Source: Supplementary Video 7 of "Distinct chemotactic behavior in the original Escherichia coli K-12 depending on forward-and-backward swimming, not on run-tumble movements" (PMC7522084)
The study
The authors compare an original K-12 strain, ATCC10798, with W3110, a K-12 derivative that is wild-type for chemotaxis. They examine swimming, the shape and rotation of the flagellar filaments, and the flagellar motors that turn them.

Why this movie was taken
It is part of the close-up imaging of filaments on cells held to the glass. The text indicates that the cell is W3110; the caption itself does not name the strain. Cells were labelled with biotin and Cy3-streptavidin to make the filaments fluorescent, and attached to glass treated with poly-L-lysine and BSA so that filaments could still rotate freely. Single grey-scale panel, TIRF microscopy: only label very close to the glass is excited, so brightness varies as parts of a filament enter and leave this thin layer. Frames are 2.5 ms apart; the printed clock, in seconds, runs from 0.00 to 0.43. Scale bar 2 µm.

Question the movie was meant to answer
How do the shape and rotation of a flagellar filament behave over time on a stuck cell, and does either change?

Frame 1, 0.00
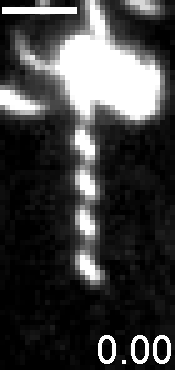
The system is a single *E. coli* cell, probably W3110, fixed to the glass by its body while at least one flagellum stays out in the medium. Each flagellum is a long flagellin helix joined through a flexible hook to a rotary motor in the envelope, driven by proton flow through its stator units. Known work shows that counterclockwise rotation suits the left-handed normal helix, with a pitch a little over 2 µm. When CheY-P switches the motor to clockwise, the torque can flip flagellin subunits into right-handed semicoiled or curly forms, with pitch near 1 µm. With the body held, the motor's work goes into turning the filament, so the movie can test whether its form and rotation hold or change.

The filament extends straight from the cell for over 4 µm, and its turns approach the glass at four Cy3-bright segments. All slant the same way, so each is probably the same side of successive turns, since TIRF hides the far side. Their spacing, about 1.1 µm, points to a short-pitch semicoiled or curly form rather than normal. The slant alone cannot settle handedness without knowing the viewing orientation, and one frame cannot show rotation. Other filaments also leave the body.

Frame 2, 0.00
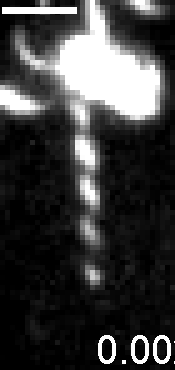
The motor is turning the filament: the helix keeps its form while its wave advances along a fixed length, the signature of rotation rather than sliding or growth. Every glass-facing turn sits about 0.2 µm farther from the cell, with spacing still near 1.1 µm and the slant unchanged, and another turn now emerges beside the body. The tip stays about where it was.

The shift is roughly a fifth of a turn in one 2.5 ms frame interval, or about 80 revolutions per second, a plausible motor speed. One pair of frames cannot rule out four-fifths of a turn the opposite way, at about 320 per second. An outward wave would mean clockwise rotation if the helix is right-handed, counterclockwise if left-handed; both push fluid outward.

The outer turns dim, so the free end probably lifted slightly from the glass. The curved filament on the other side of the body barely changes, so it may be stuck.

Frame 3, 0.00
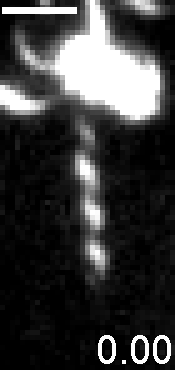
The motor keeps turning the filament without changing its form: the turns are still about 1.1 µm apart and slant the same way, so the short-pitch helix persists. The glass-facing segments now lie about midway between their previous positions, a change in phase of roughly half a turn. The far end of the filament stays in place, so the helix is rotating, not sliding outward.

A half-turn looks the same whichever way it was made, so this step cannot show direction. Made in one 2.5 ms interval, it means a momentary rate near 200 revolutions per second, more than twice the rate of the step before, so rotation is uneven. The outward direction remains provisional.

The outer turns brighten while the turn beside the body dims, so the filament probably rocks on its flexible hook, bringing its outer part back toward the glass. The curved filament still barely moves.

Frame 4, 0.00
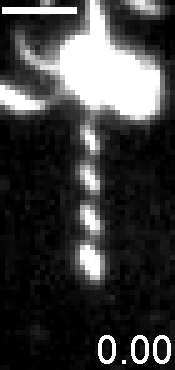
The motor keeps driving the same short-pitch helix. Every glass-facing turn sits about 0.2 µm farther from the body, less than a fifth of a turn, with spacing still near 1.1 µm and the slant unchanged. The tip barely moves, so this is again rotation rather than sliding.

Read as outward, the three steps so far total about 0.85 turn in 7.5 ms, averaging near 110 revolutions per second, but unevenly. The opposite reading needs about 290, which is less likely but not excluded. Intermittent drag from the glass, or the filament's tilting, could explain the uneven steps.

The filament also swings slightly sideways at its outer end and brightens along its length, most at that end, so it has probably pivoted on its hook and dipped closer to the glass for the moment.

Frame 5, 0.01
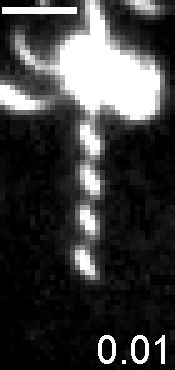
The motor shows little net rotation over this 2.5 ms interval. The filament keeps its short-pitch form, and its glass-facing turns stay within about 0.05 µm of their earlier places along the axis, about 0.06 turn, with the same slant and about 1.1 µm spacing. Passing friction with the glass is a likely cause, while a brief motor pause is possible. A whole turn would give nearly the same picture but needs about 400 revolutions per second, improbably fast for an *E. coli* motor.

The outer end swings sideways by about 0.15 µm and its last turn dims, while turns nearer the body brighten. The filament is probably rocking on its hook, in and out of the TIRF layer.

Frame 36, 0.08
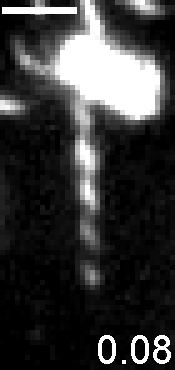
The motor has kept the same helix turning for nearly 80 ms, about seven revolutions at an average near 95 per second, without a polymorphic switch: turns remain near 1.1 µm apart with the same slant. The wave moves outward throughout, with no sign of reversal, and the latest turn took about 10 ms.

Rotation is uneven within each turn. The helix covers about half a turn in one 2.5 ms step, then slows to little more than a tenth of a turn at nearly the same phase as in the earlier near-stop. A slowdown tied to rotation angle fits contact with the glass or wobble about a bent hook better than a random motor pause. The outer turns are dim now but were bright moments ago, so the filament still rocks in and out of the TIRF layer.

The filament beside the body has withdrawn from its earlier reach and stays dimmer, probably because it has lifted or shifted. The curved one flickers without a lasting change, so part of it probably moves in and out of the TIRF layer.

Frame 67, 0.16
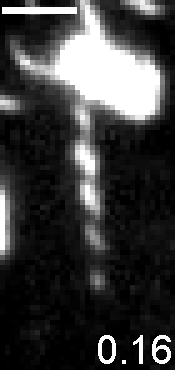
The motor is still turning the same short-pitch helix about 80 ms later, roughly seven more revolutions, with no polymorphic switch: the turns remain about 1.1 µm apart and keep their slant. The average is about 90 revolutions per second. The slow part of the stroke moves in small, growing outward steps. A reverse reading would need almost a whole turn per frame, close to 400 per second, so outward rotation is now well supported.

The stroke remains uneven, with about 0.3 turn in the step before a near-stall of about 0.05, then acceleration back to about 0.3. The outer turns are brightest around the near-stall and dim as the helix speeds up, which strengthens the idea that glass contact slows it once per turn, though wobble about the hook may bring it there.

The curved filament brightens over a few frames, so it has come closer to the glass. Just inside the field, a neighbouring object, probably another cell, has also come close to the glass without visibly affecting this filament.

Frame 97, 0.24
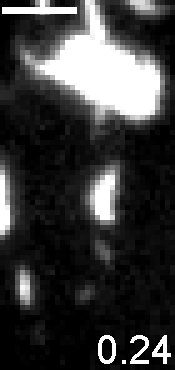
The motor stops driving the wave outward and most likely reverses, and the filament then changes form from its base. From about 0.17 the short-pitch helix stands almost still for about 10 ms. Near 0.19 its inner turns step about 0.2 µm back toward the cell, slant unchanged, while the outermost turn hardly moves. This is the first inward step after about sixteen outward turns. An inward wave on the same helix means the opposite rotation, counterclockwise if that helix is right-handed. CheY-P leaving the switch is the probable cause, though nothing here reports it.

The base then swings sideways along the body. A longer-pitch stretch grows out behind the old turns and pushes them outward as they fall from four to three by 0.21 and two by 0.22. By 0.24 the stretch nearest the body slants the opposite way, with the next turn about 1.7 µm behind it: probably the left-handed normal form, which goes with counterclockwise rotation in known work (PMC3917375). The old outer turns barely rotate between 0.17 and 0.20, so the motor's first turns probably go into unwinding the base rather than spinning the whole filament. A moving junction between two forms is also known from other work (PMC8291660).

The outer part still slants both ways and its end swings freely, so the old form probably persists there. The filament can be followed frame by frame through this, so replacement by another is unlikely. The bright streak beyond it probably belongs to the neighbouring cell.

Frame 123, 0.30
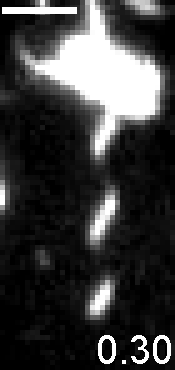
The normal form spreads to the tip, and from about 0.29 the filament holds it along the whole length in view. On the way, the wave slows almost to a stop between 0.25 and 0.265 while the outer part tilts. The end then bends into a hook, sweeps round by 0.28 and straightens, probably as the last of the old form is turned over. Three glass-facing turns now lie about 2.2 µm apart, all slanting opposite to the earlier short-pitch turns. The helix reaches about 5 µm from the body, slightly farther than before, as expected if the same filament opened into a longer-pitch helix.

The motor moves the wave outward one pitch in about 10 ms, near 100 revolutions per second. Three steps cover 0.25–0.3 turn each and the last about half that, so rotation is still uneven, though without the earlier half-turn jump and near-stall. If normal is left-handed, this is counterclockwise rotation, at similar speed to the earlier, probably clockwise state. No further reversal shows.

The separate streak comes and goes every few frames, so it is probably a neighbour's rotating filament dipping in and out of the TIRF layer.

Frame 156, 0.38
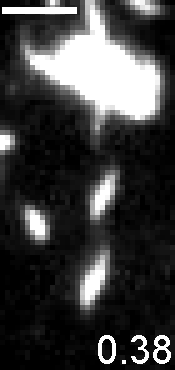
The motor has kept the filament in its normal form for about another 80 ms, probably seven or so turns, with no sign of switching back. Glass-facing turns remain about 2.2 µm apart with the same slant, and the filament's reach is unchanged. The continued outward wave supports sustained counterclockwise rotation if this helix is left-handed, as expected when CheY-P stays off the switch.

Rotation covers roughly 0.8 turn in the latest 10 ms, or about 80 revolutions per second, near the earlier rate. Two steps of about 0.1–0.15 turn precede two near 0.3. The slow part returns near the phase where the last step at 0.30 was short. It coincides with three turns near the glass, including the outermost, so extra surface drag is probable; hook wobble remains possible.

The separate filament, probably the neighbour's, keeps returning to the glass, sweeping inward before it fades again, as a rotating filament would.

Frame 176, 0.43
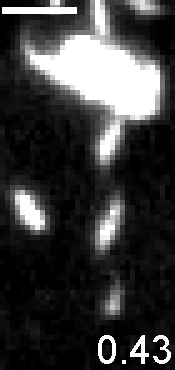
The motor still turns the filament in its normal form at the end of the movie: glass-facing turns stay about 2.2 µm apart with the same slant, and no switch back shows. The wave covers only about half a turn in the last 10 ms, roughly 50 revolutions per second. A step of about 0.25 turn is followed by three near 0.1, at almost the same phase as the slow part at 0.38. This is the slowest such stretch since the normal form settled, but the movie ends before the fast part of the stroke, so it does not show that the motor has weakened.

That recurrence favours drag or hook wobble over random pauses. Slowing persists as the outermost turn fades near the tip, so contact nearer the body may contribute. The filament's outer part has also pivoted sideways by about 0.4 µm.

Overall, one polymorphic change appears. The outward wave stopped near 0.17 and stepped briefly inward near 0.19, and the new form then spread from base to tip by about 0.29. Outward waves before and after it, with opposite slants, support a clockwise-to-counterclockwise reversal that came before the change of shape.

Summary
An *E. coli* cell fixed to glass, probably W3110, turns a flagellar filament with an ion-driven motor through a flexible hook. Because the body cannot swim, the motor's work shows as waves travelling along the filament. Up to about 0.17, the filament was a short-pitch helix, with turns about 1.1 µm apart and the wave moving outward at an average of about 93 revolutions per second, unevenly within each turn. The wave then stood nearly still, and near 0.19 the inner turns stepped about 0.2 µm back toward the cell, the only clear inward step of the short-pitch helix. A longer-pitch stretch with the opposite slant then grew from the base, pushing the old turns outward as they dwindled from four to two by 0.22, and it reached the tip by about 0.29. The whole visible filament kept a 2.2 µm pitch from then to 0.43, sending waves outward at about 90 revolutions per second on average. In known work, normal filaments go with counterclockwise rotation and semicoiled or curly ones with clockwise (PMC3917375). CheY-P leaving the motor switch is the probable cause, but nothing in the movie reports it.

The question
Both shape and rotation change, in that order of cause: rotation first, shape second. The outward wave stops near 0.17 and briefly runs inward while the old slant persists, which is what a reversal on an unchanged helix should look like. The new form follows from about 0.20, spreads from base to tip, and is complete by about 0.29. During the first part of this, the old outer turns hardly rotate, so the motor's turning is probably spent on converting the base. Because the slant flips while the wave is outward both before and after, the rotation sense must differ between the two states. The filament can be followed frame by frame through the change, so substitution by another filament is unlikely. The exact frame of reversal is uncertain, since a stall cannot be told from the very start of reverse rotation.

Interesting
1. The short-pitch form was probably curly rather than semicoiled. The visible reach grew only about 20%, from roughly 4.5 to 5.4 µm. In the paper's companion movie, a normal filament becoming semicoiled shrank to about 60% of its reach, close to what published *E. coli* dimensions predict (PMC8291660). The short-pitch turns were also narrower than the normal ones, whereas semicoiled turns should be wider. The caption of this movie likewise names it curly. Confidence is moderate to high; measuring the full shape in three dimensions would test it.

2. Rotation slowed near the same phase in successive turns, in both forms. This suggests glass drag or hook wobble rather than random pausing. Confidence is moderate. Filaments held farther from the glass, or hooks made stiffer, should separate the two.

3. A neighbouring body, probably a cell, occupied the field edge brightly from about 0.15 to 0.30, arriving shortly before the wave stopped. Its flow or contact might have helped flip the filament, though coincidence is likelier, because the stop and inward step came before the shape change and point to the motor. A streak beside it pulses every 13–15 ms after about 0.30, probably a neighbour's filament turning near 70 per second. Confidence is low for the trigger and moderate for the rotation. Repeating with isolated cells and applied flow, alongside a *cheY* deletion, would test the trigger.

